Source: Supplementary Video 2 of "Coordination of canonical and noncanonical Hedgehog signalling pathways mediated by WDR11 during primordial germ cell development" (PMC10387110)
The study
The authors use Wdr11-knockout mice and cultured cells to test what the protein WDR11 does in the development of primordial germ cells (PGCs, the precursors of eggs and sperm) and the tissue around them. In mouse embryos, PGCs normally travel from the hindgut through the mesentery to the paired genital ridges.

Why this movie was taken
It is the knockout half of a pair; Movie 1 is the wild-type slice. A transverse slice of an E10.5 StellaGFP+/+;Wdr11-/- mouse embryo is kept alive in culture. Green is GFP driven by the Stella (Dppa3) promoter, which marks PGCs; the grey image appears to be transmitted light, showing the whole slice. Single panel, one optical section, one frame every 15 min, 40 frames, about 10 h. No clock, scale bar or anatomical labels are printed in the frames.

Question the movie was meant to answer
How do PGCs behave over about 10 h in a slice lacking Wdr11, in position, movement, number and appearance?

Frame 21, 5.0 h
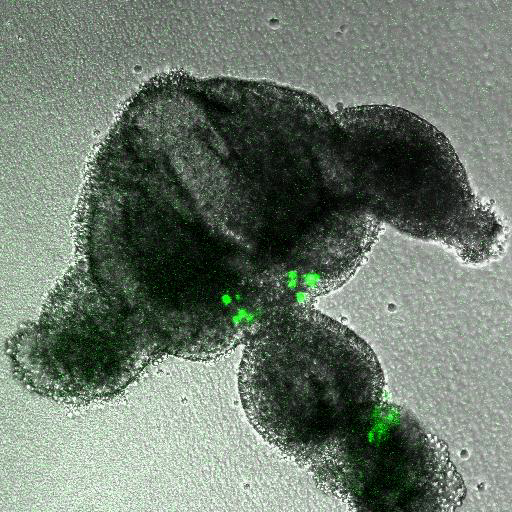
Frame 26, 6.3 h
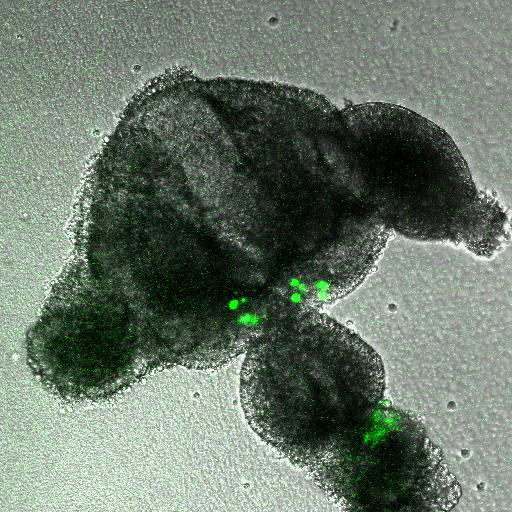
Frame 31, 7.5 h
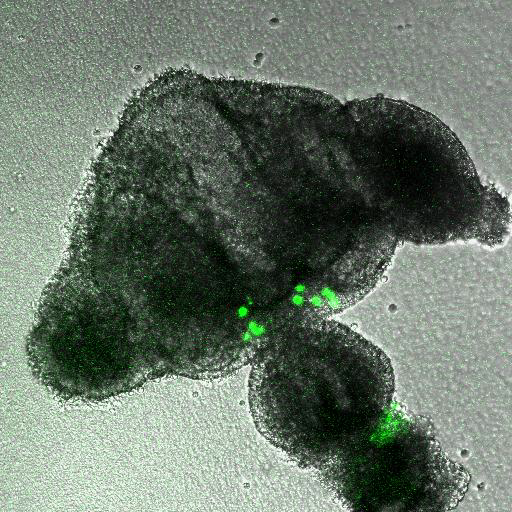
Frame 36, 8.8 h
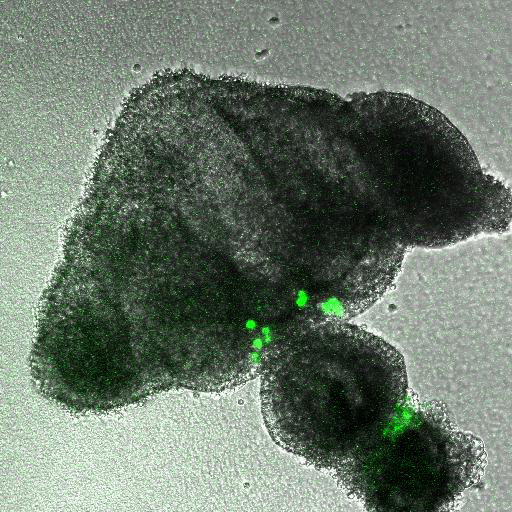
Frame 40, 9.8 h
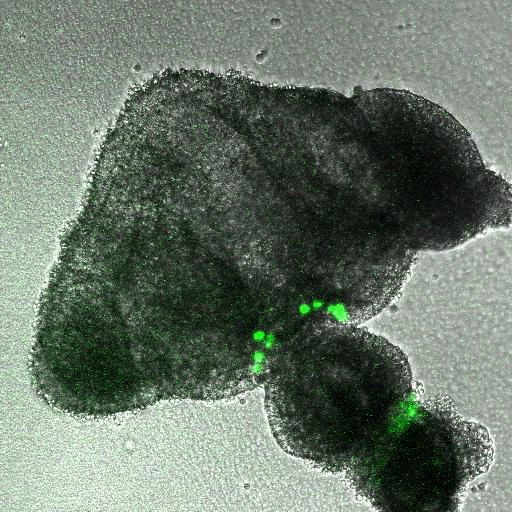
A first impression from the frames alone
Two germ cells leave the same inner group one after the other and head toward the outer cells. Seen: one member of the inner trio pulls away at 6.5-7.0 h, crosses to the outer pair and packs with it by about 8.8 h. A second then swings out of the remaining pair at 9.0-9.2 h and stands apart by 9.8 h along a similar line, while its former partner lags. Nothing comparable in direction happens on this side in the first 6 h. Inference: sequential departure along one path could reflect a local guidance cue, a preferred track in the matrix, or attraction and adhesion to germ cells already at the edge. The late start could be recovery from slicing, or a path opened as the tissue rounds up. It argues that Wdr11-null germ cells can still translocate. Two events in one optical section do not establish guidance.

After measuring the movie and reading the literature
Germ cells peel off toward a deforming gonad
In one mouse slice lacking Wdr11, one germ cell left a small group and joined cells at the future gonad and a second began to separate hours later; this fits ordinary late germ-cell migration in tissue that is itself moving, and the two cells give no specific evidence of a shared path.

Mouse germ cells leave the midline and collect at the genital ridges. The first reader saw two Wdr11-null cells leave one inner group in turn and suggested a common path. First, what is missing: one optical section, no somatic nuclear label and no perturbation, so cause is untested; two cells cannot give a chance test.

Both separations are real, and 1 of 2 is completed. B leaves over frames 26-29 and joins the outer pair at 35-36. A swings round D over frames 36-40 and stands 13.8 px away without arriving. The stage is steady.

The first reader's refutation test was equal movement of nearby tissue. Transmitted-light matching with GFP masked recovered a known shift. B moved +18.6 px in x while local tissue moved +13.2; the excess of about 5 px arose early, and afterward B moved with the tissue. The upper outer cell lagged by 8.6 px, which helped close the gap. A exceeded tissue by 2.6-7.8 px. So the refutation is partly met for 1 of 2 cells, with an error of a few pixels.

Some results go against a tissue account. In automatic tracks, 11 of 12 knockout and 17 of 21 wild-type cells differ from tissue by at least 5 px, so carriage does not describe these cells generally. That tracker missed B and A as whole tracks, so it is weak either way. On the opposite side of the slice 2 of 3 cells exceed tissue toward the ridge and the third lags.

The shared-path idea was tested by carrying both paths with the tissue to frame 40: they run roughly parallel, about 7 px apart, and do not overlap, although in raw coordinates A ends on B's old path. Common target, start and tissue motion already predict similar directions. 'Nothing comparable before 6 h' is doubtful because of one early peak of uncertain identity.

In wild type, strands merge into ridge clusters by eye; 1 of 21 automatic tracks clearly exceeds tissue ridge-ward. No two-cell sequence was tested there.

Fig. 2 uses this slice, marks this edge as ridge and reports slower movement with directionality not significantly changed. Figs 1 and 8 show fixed embryos and co-cultures. The nearest paper opened, PMC3188585, already describes individual migration and slow coalescence at the ridge in slices. Only the timing of two departures in one slice is new.

I commit, at about 80%, to ordinary asynchronous migration and coalescence in a deforming slice. I found no tissue correction described for the published tracks; whether that affects the genotype difference was not tested.

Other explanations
Percentages are separate judgements; 3 can coexist with the main account.

1. Purely passive carriage by tissue. For: B after frame 30 equals tissue. Against: B's early +5 px; A's excess and axis rotation; most tracks do not follow tissue. About 8% as a full account.

2. Shared track or follower behaviour. For: same direction, in sequence; A ends on B's old path in raw coordinates. Against: tissue-corrected paths are parallel and about 7 px apart; n = 2; only 1 of 2 completes; common target and nearly common start predict similar directions. Tissue error of a few px means it is not excluded. About 5%.

3. Attraction or adhesion to outer PGCs. For: B packs and stays (1 of 2); an outer cell protrudes toward A; E-cadherin block in E10.5 slices reduces coalescence. Against: not separable from ridge homing here. About 25% as a contributor.

4. Recovery from slicing, or a path opened by rounding. Untested; weakened by one similar early movement of uncertain identity. About 5%.

5. Imaging artefact. Stage drift excluded; a focus swap is unlikely given steady brightness but not excluded in one optical section. About 5%.

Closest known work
Nearest: PMC3188585 (opened by keyword). Same: mouse germ cells migrate as individuals and aggregate in the gonads; in E11.0 wild-type slices they move slowly and coalesce into big clusters in the ridges. Differs: wild type, slightly later, no two-cell sequence in the passages read. Left as new: only the timing of two individual departures in one knockout slice.

PMC2631600 (opened by keyword): control E9.5 slices clear the midline and form two ridge clusters; statins slow PGCs. Differs: stage and drug.

PMC12409985 (review, opened by keyword): E-cadherin block in E10.5 slices gives fewer ridge PGCs and less coalescence. Differs: not Wdr11.

PMC3652777 (opened by keyword): directional migration persists without genital ridge somatic cells, but final positioning is disrupted. Differs: Wt1 mutant.

PMC11165723 (review, opened by keyword): mouse PGCs combine active and passive movement; the passive phase is with the hindgut, earlier than here.

PMC12998503 (opened by keyword): E7.5-E9.5 migration; nothing on passive or collective movement was returned.

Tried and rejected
Stage drift: rejected. Tissue estimates at A and D, frames 27-35: not relied on. GFP component counts: uninformative because touching cells merge. Automatic tracking of both slices: failed its positive control (B and A not recovered whole) and builds up tissue error over long tracks, so its absence of ridge-ward knockout tracks is not evidence of absence; its medians (net cell / tissue, px per h: knockout 4.89 / 7.10, wild type 2.88 / 3.79) come from one slice each and support no genotype claim. My earlier statement that an early comparable move disproves the late start was narrowed: one peak, identity uncertain. Conversion to micrometres was not attempted.

